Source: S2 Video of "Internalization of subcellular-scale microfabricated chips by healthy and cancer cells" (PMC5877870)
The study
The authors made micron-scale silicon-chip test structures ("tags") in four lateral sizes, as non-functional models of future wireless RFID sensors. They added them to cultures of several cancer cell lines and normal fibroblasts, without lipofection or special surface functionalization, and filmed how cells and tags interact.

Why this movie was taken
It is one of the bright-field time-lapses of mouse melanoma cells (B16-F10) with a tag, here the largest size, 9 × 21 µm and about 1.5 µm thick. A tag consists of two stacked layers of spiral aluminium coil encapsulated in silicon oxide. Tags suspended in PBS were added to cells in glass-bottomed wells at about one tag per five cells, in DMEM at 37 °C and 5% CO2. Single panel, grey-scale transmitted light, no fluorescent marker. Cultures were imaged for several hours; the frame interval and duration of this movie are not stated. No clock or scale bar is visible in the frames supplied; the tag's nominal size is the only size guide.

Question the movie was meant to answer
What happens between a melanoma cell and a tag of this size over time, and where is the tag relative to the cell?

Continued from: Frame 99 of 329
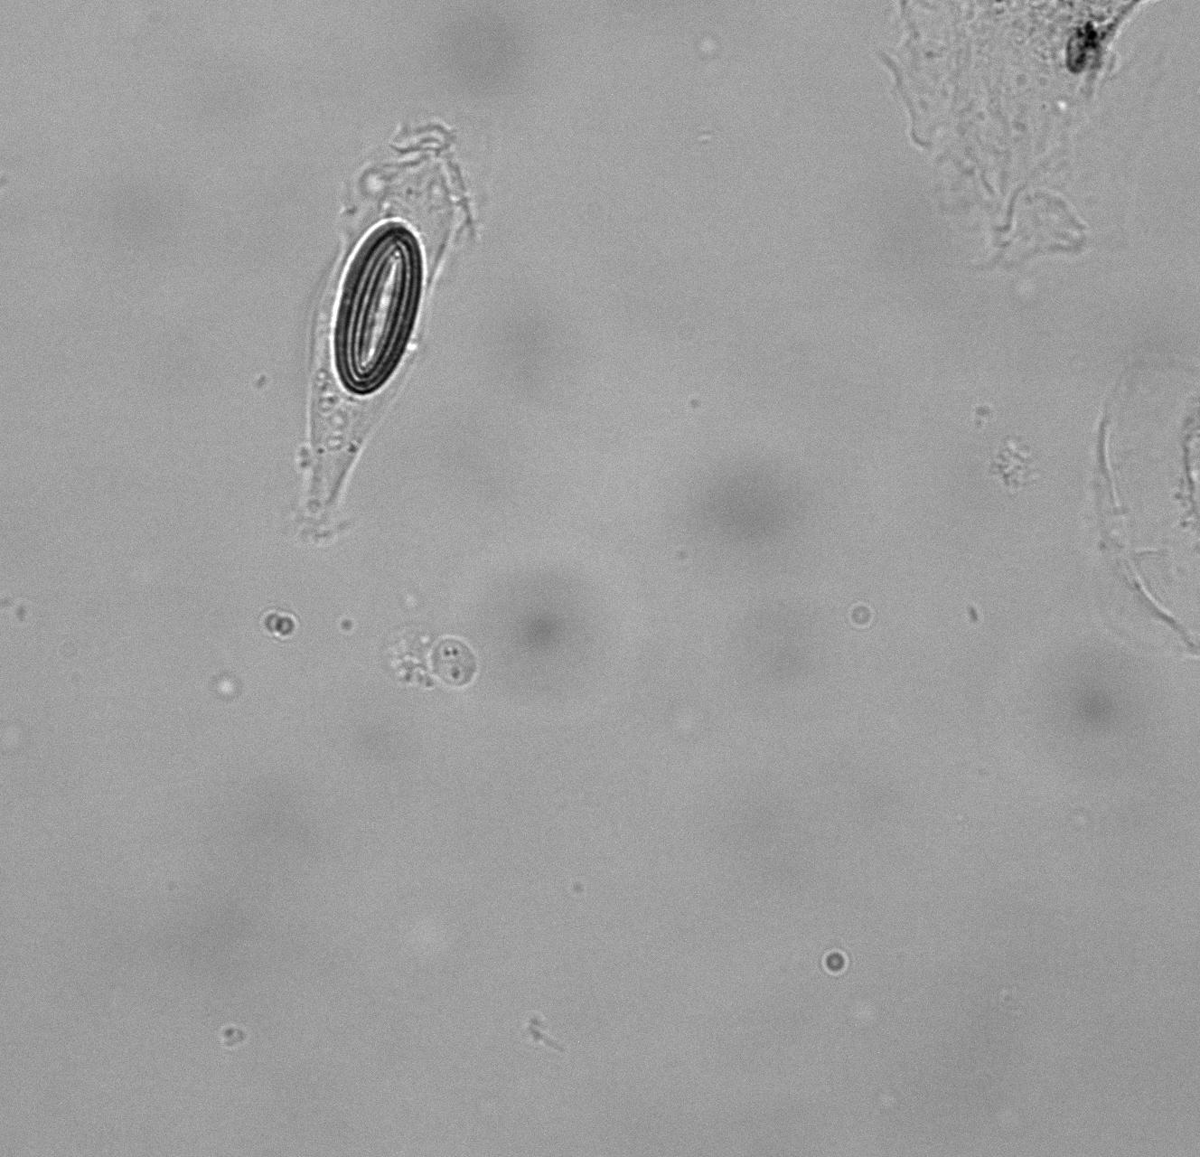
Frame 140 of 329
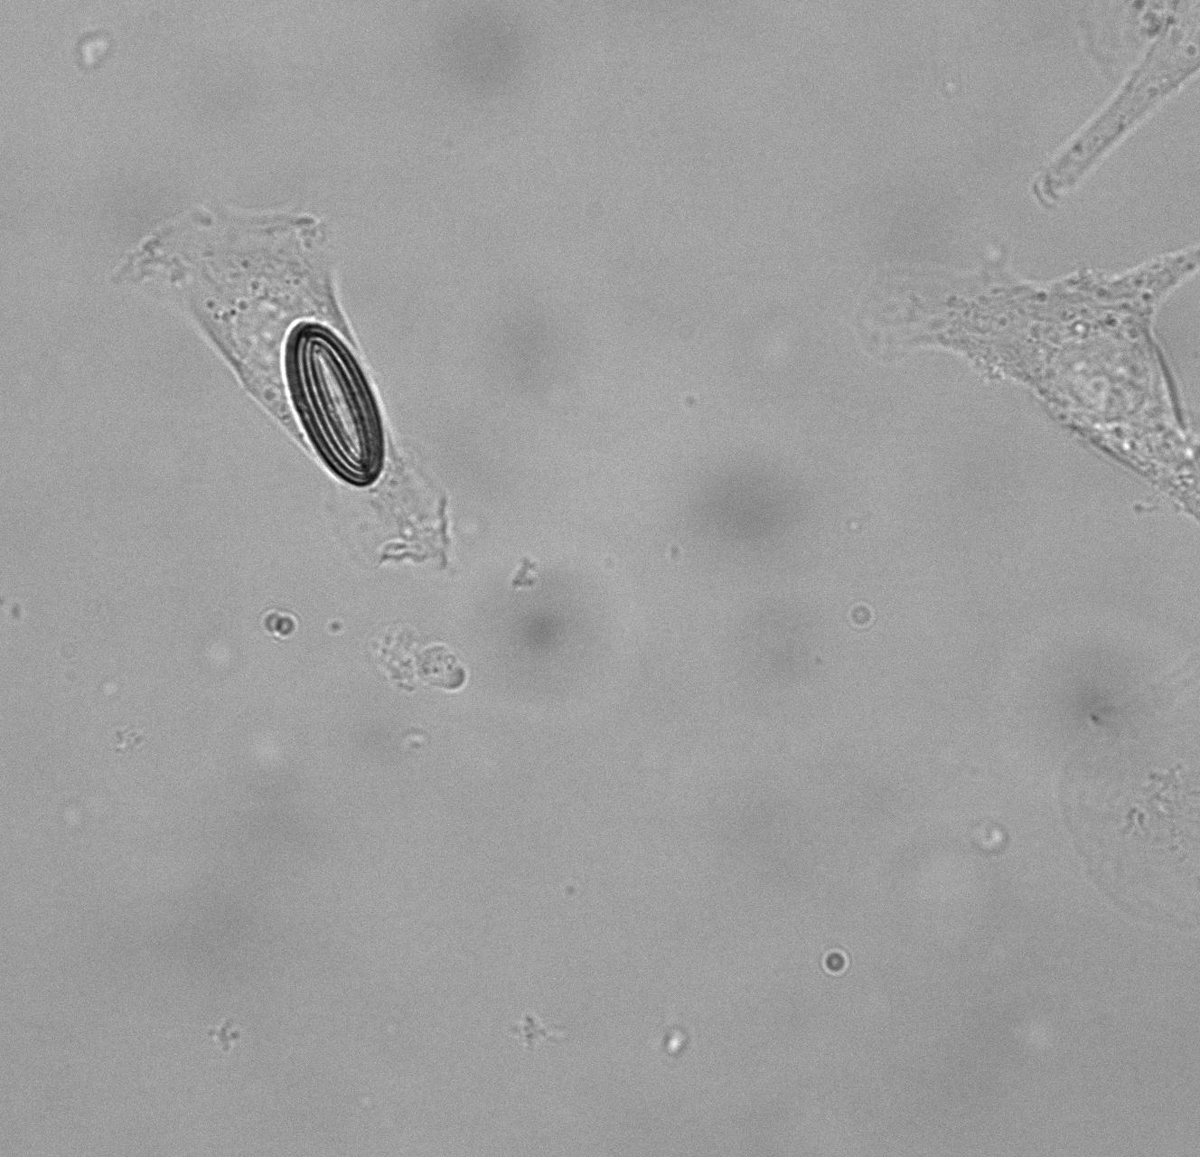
The cell has abandoned its bipolar axis, contracted, and rebuilt protrusion along a new one. The widening end did not win lastingly: the opposite end reopened into a ruffling sheet, then the first end withdrew and the body gathered around the tag with ruffles on most sides. This fits adhesion release at that end followed by actomyosin contraction. Broad sheets then spread from both sides of the tag. One has become a large fan holding most of the vesicles, while the other shrank to a small, folded sheet, so actin assembly probably now favours the fan.

The tag moved most during the collapse, by about three-quarters of its length, then swung onto the new axis and shifted only slightly as the sheets competed. It therefore follows the cell body more than the protrusions. A rounded outline that appeared beside it is probably the nucleus. The tag now spans a waist barely wider than itself, compatible with surface attachment or a tight membrane sleeve. Tagless neighbours also reshaped extensively, so the tag need not drive this repolarisation.

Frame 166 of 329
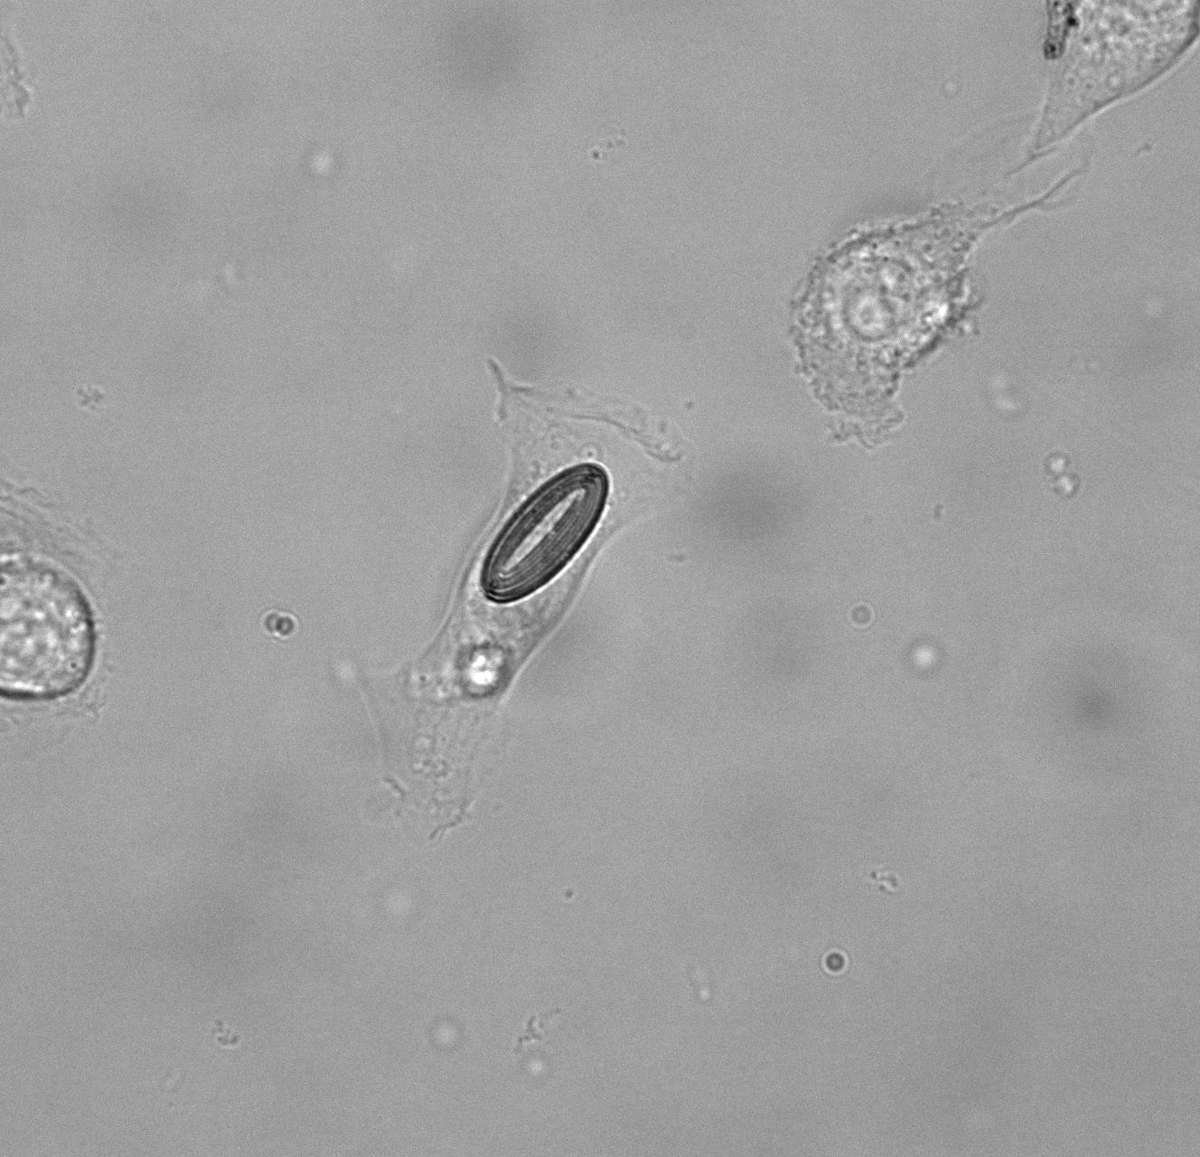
The cell has made another step and is again bipolar. The large fan collapsed rather than winning, contradicting my last guess. The cell gathered around the tag, then spread a crescent on the opposite side. Its two ends have since traded dominance, one broadening as the other narrows. The end beyond the tag is now wider, and both have folded margins. Limited actin-assembly capacity or competing membrane tension could produce this seesaw.

The tag moved about 1.4 tag lengths overall, fastest as the crescent formed, when it also swung sharply. It has barely moved during the latest contest. Its rear flank stayed inside a thin arched cell margin, so it now lies well within the cell's outline, but beneath or inside remains unresolved.

The advancing sheet also captured a rounded piece of debris, possibly a cell fragment, which was drawn toward the body as that lobe retracted and is now carried there. The cell therefore picks up other objects too, although engulfment is likewise unproven.

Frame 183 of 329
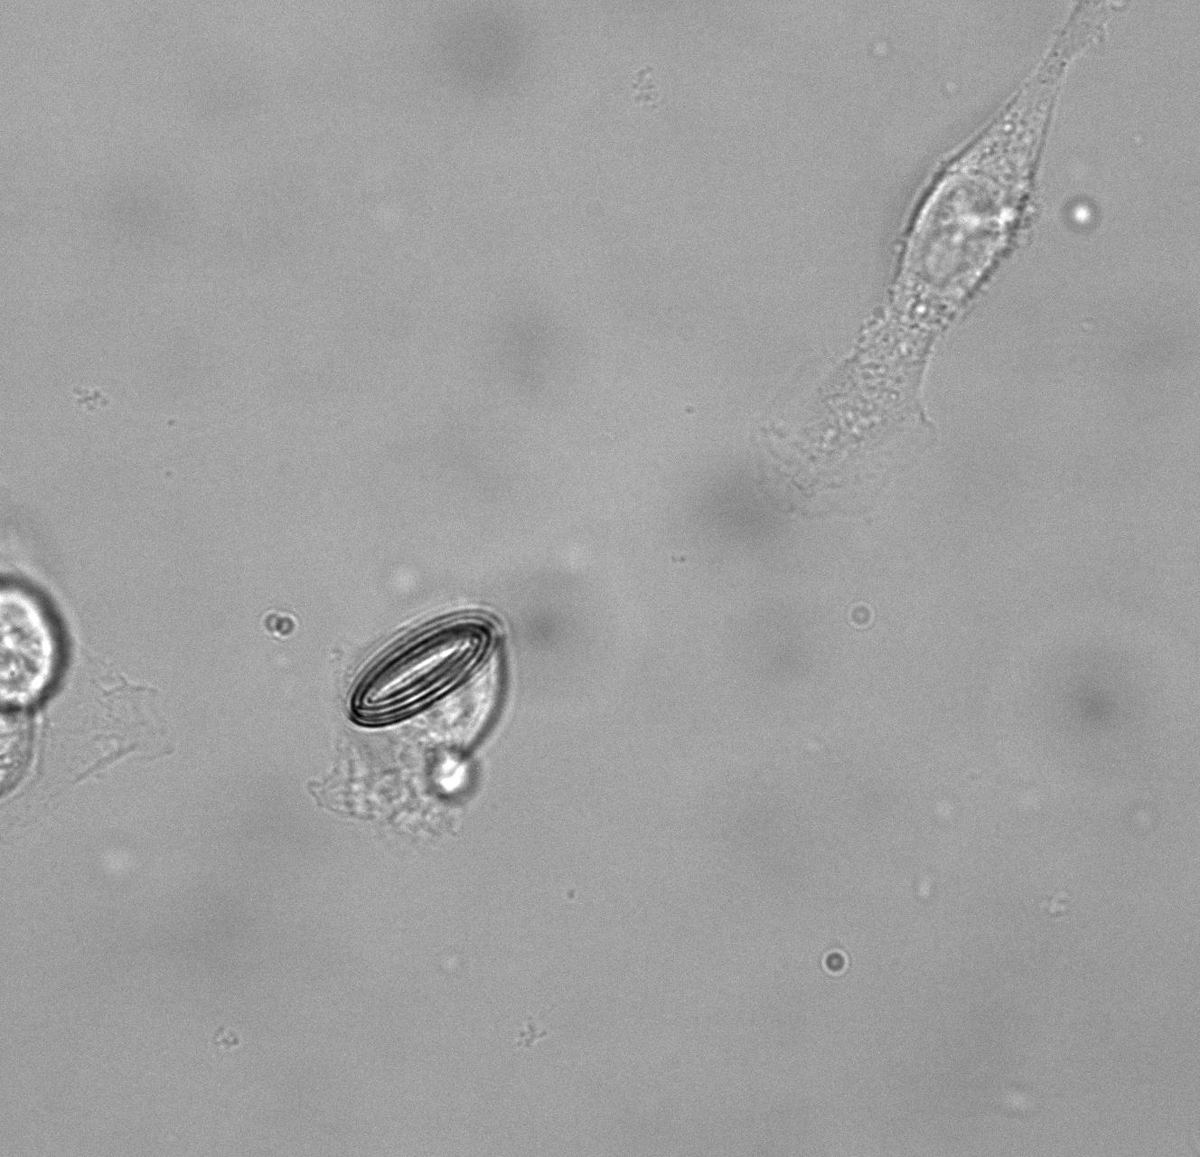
The cell has reversed again in a single fast contraction, pulling the tag back with its body. The end beyond the tag won at first: its lamella ruffled wide while the opposite end thinned to a tail. That tail then shortened and reopened as a ruffling sheet, and the tag-side fan narrowed and collapsed abruptly. Adhesions there probably released, letting actomyosin tension draw the body toward the new sheet.

The tag had crept about half its length toward the first front, then travelled nearly 1.5 lengths back, most of it during the collapse. It now sits at the rear beside a rounded, thickened cell edge. Its coil lines have gained defocus fringes, so the contracting body has probably lifted or tilted it. That fits a tag riding on the cell, though an engulfed one would rise too, and the faint outline beyond its rear may be optical rather than cytoplasm.

The debris now protrudes at the cell margin, which favours surface attachment for it. The tagless neighbour meanwhile elongated and spread a lamella.

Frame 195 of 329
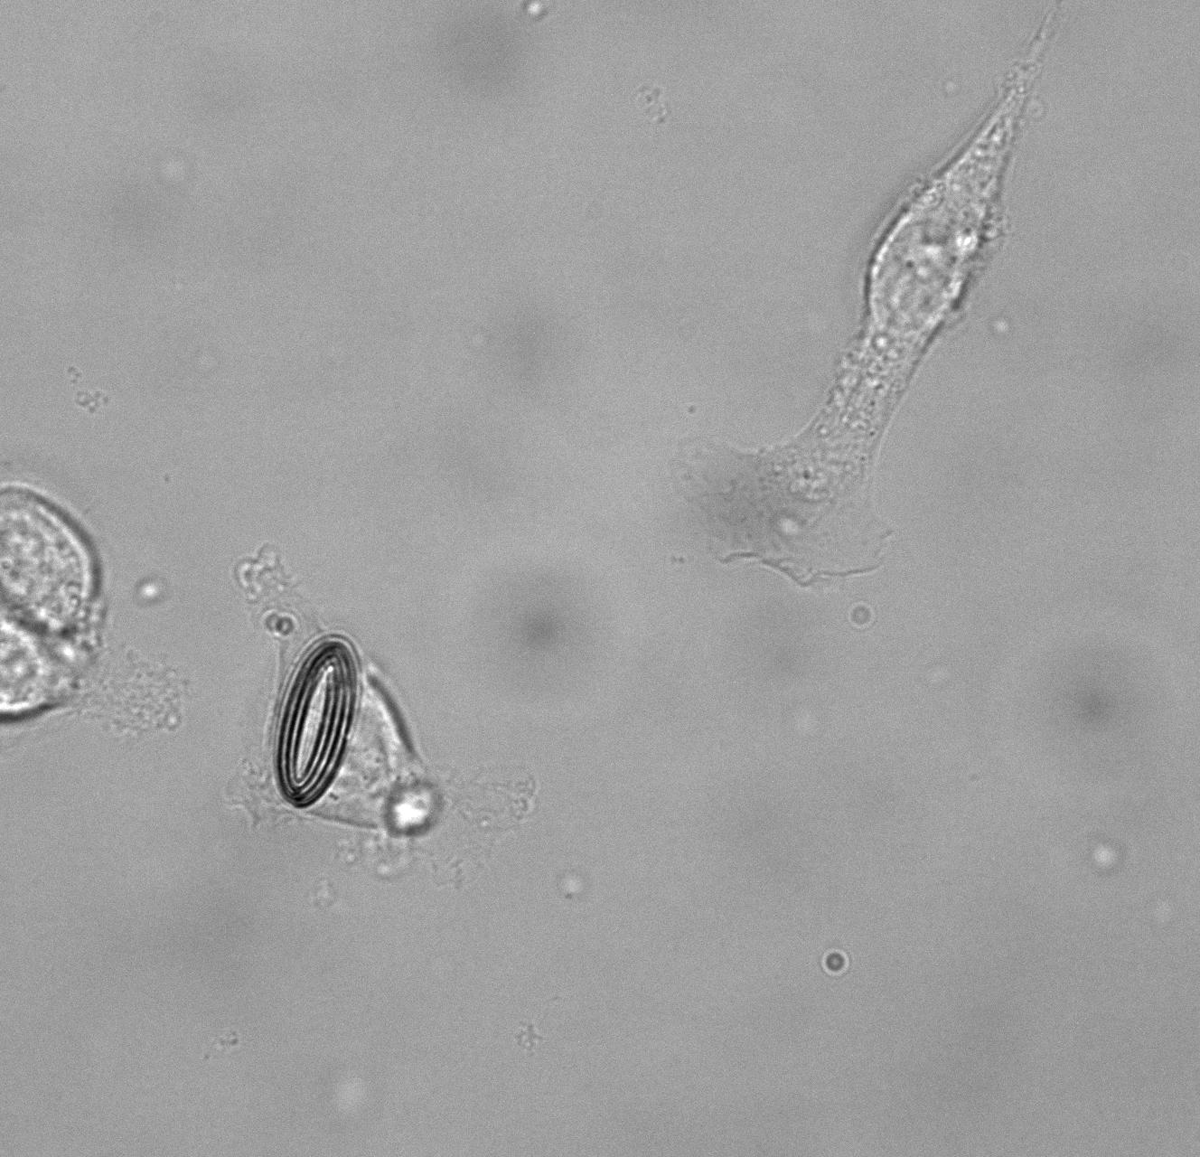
The cell has converted its fast contraction into a multipolar spread instead of extending the sheet it contracted toward. Ruffles broke out around most of the body, including beyond the tag, then sorted into three sites: an arm beyond one end of the tag, a small ruffle near its other end and a sheet beside the captured debris. The arm began as a broad fan and has just narrowed to a ruffled tip. Taut edges now link the sites, probably because actomyosin tension spans adhesions at each corner.

The tag moved about 0.7 of its length, mostly early, and turned about 40° in steps, the largest at the end as the fan narrowed. A thin margin now runs outside its free flank, so it lies within the cell's outline, but above or inside remains unresolved. The cell spread past a small paired particle without moving it, unlike the carried debris, so contact alone does not ensure transport.

The elongated tagless neighbour meanwhile advanced behind one dominant lamella.

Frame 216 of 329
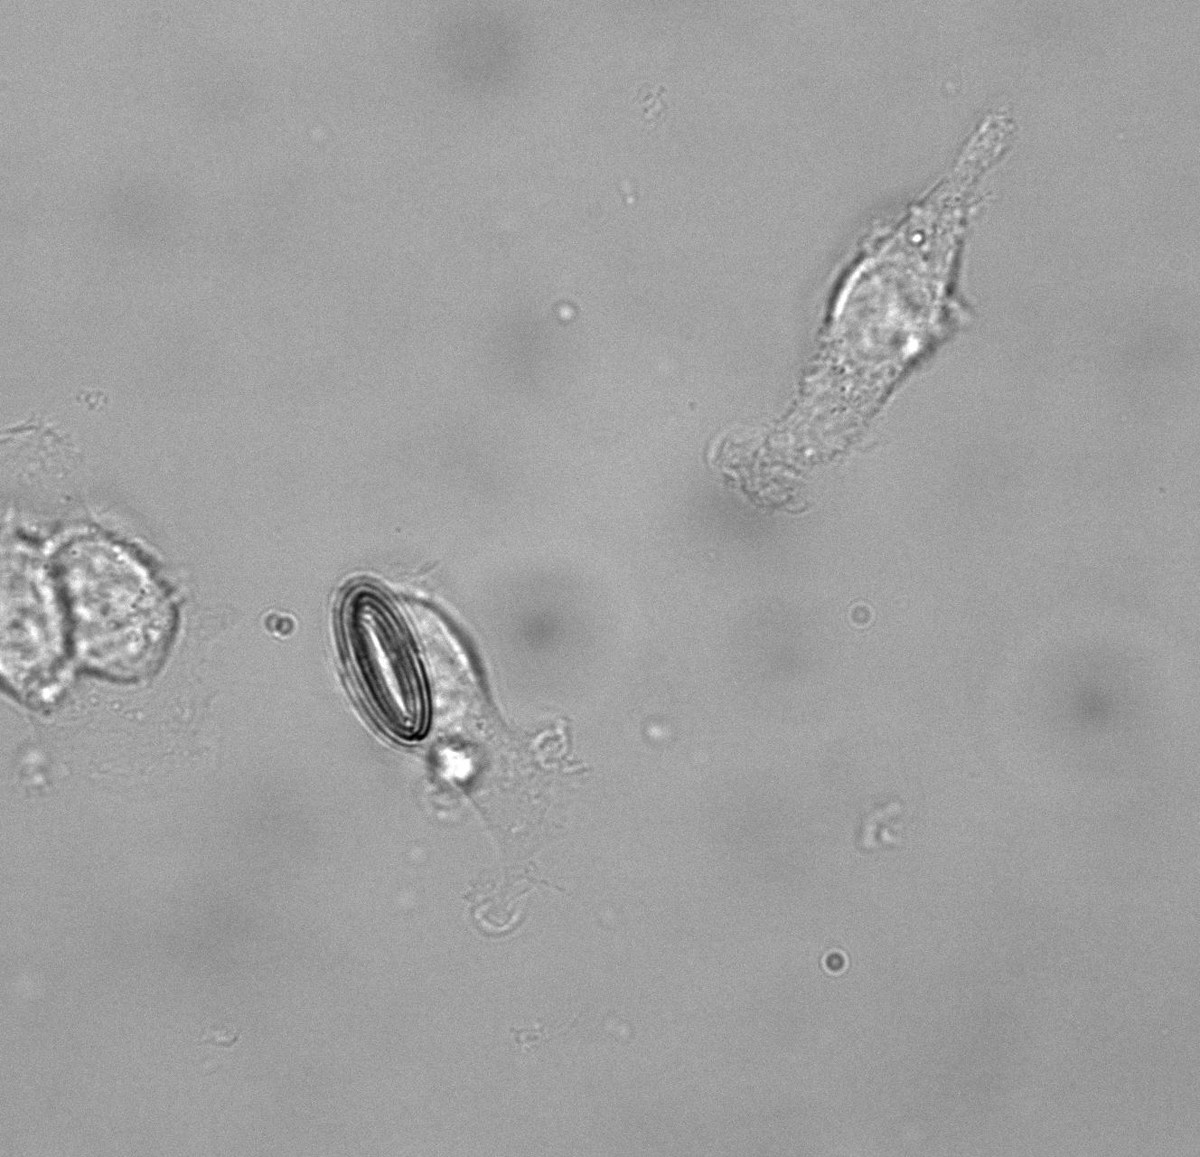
The cell has resolved its three-way spread into a new reversal, pulling away from the arm that had seemed dominant. That arm first reopened as a ruffling sheet while the sheet beside the debris shrank to a thin fibre and the small third site withdrew. Ruffling then restarted on the debris side. The arm stretched into a tapered tail and vanished quickly at the end, probably as its adhesions released under actomyosin tension. The new front is now forked, with two curled, ruffled tips.

The tag crept about 0.6 of its length while the arm persisted, turning roughly 40°, then moved back about a third during the retraction. Its free flank now forms the cell's edge, with no clear cytoplasm beyond. Surface attachment or a tight membrane sleeve could both produce this, so the position does not decide between them. The debris travelled too, while the paired particle was left behind, so transport depends on attachment.

The elongated tagless neighbour also reversed, its dominant lamella collapsing to a tail before reopening, so such switching does not require a tag.

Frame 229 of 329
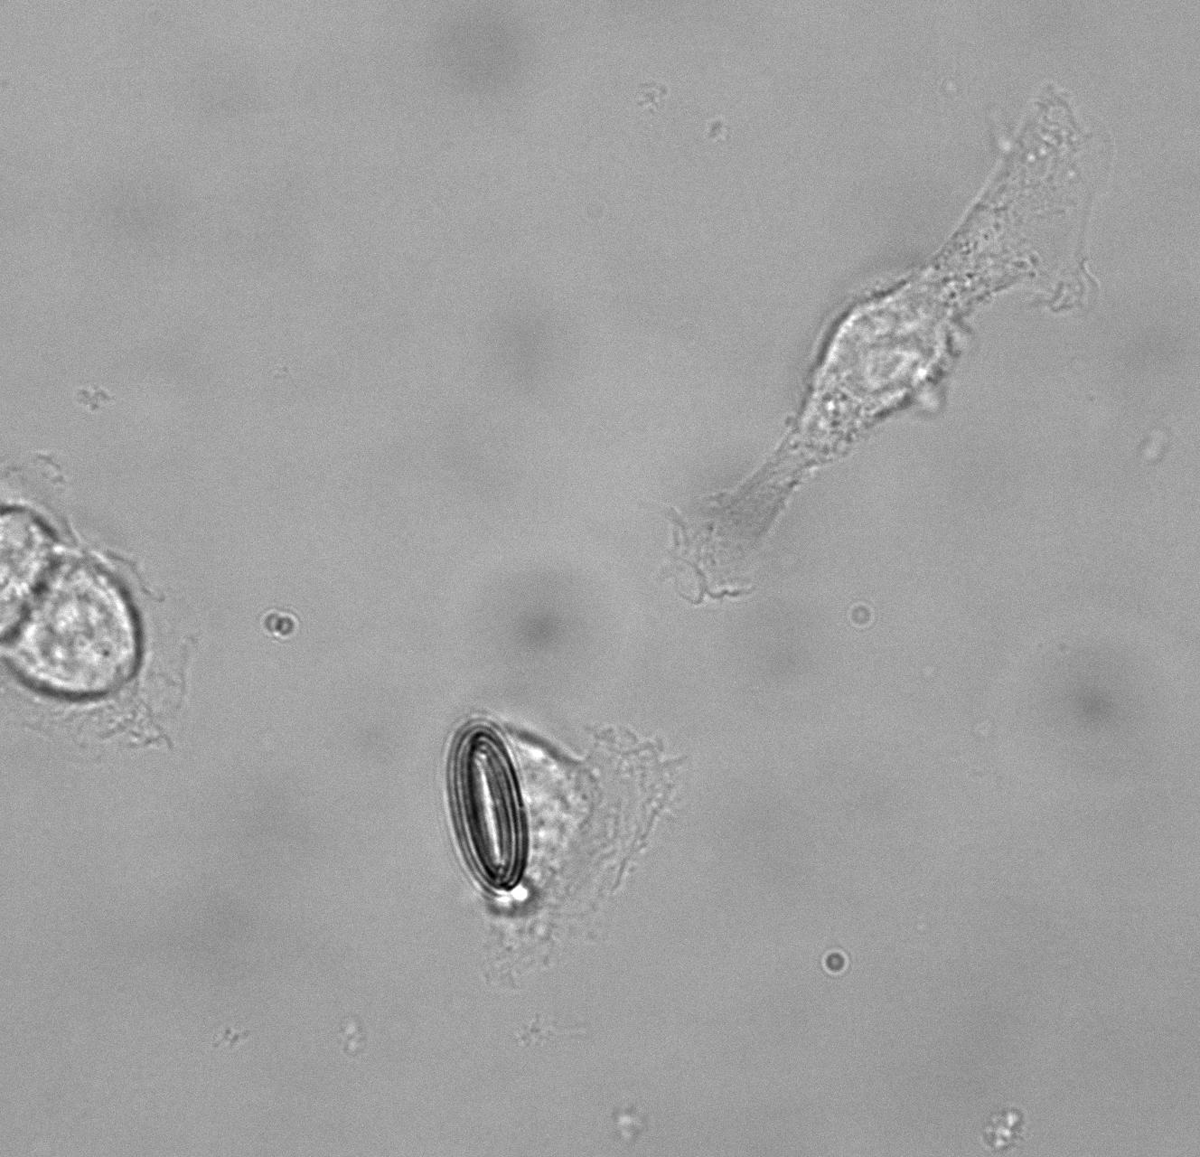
The cell has completed another step, joining its forked front into one ruffling crescent and pulling the tag along at the rear. The step was contested: a small process behind the tag spread into a thin sheet, then shrank to a thread and vanished as the crescent broadened. That is what release of the last rear adhesions under actomyosin tension would look like.

The tag moved about one length. It crept early, then nearly stalled while the rear sheet was out, and covered most of the distance in the final pull, swinging back about 20–25°. Cell briefly extended well past its free flank, which is now the cell edge again. The sheet could have crawled out beneath a tag resting on the surface, or spread from a cell that already encloses it; the two look alike here. The debris came along, whereas the paired particle stayed put despite the sheet reaching it.

The tagless elongated neighbour also reopened its thinned tail into a broad lamella. The touching pair seems to rotate about its shared contact, so motility is vigorous without tags.

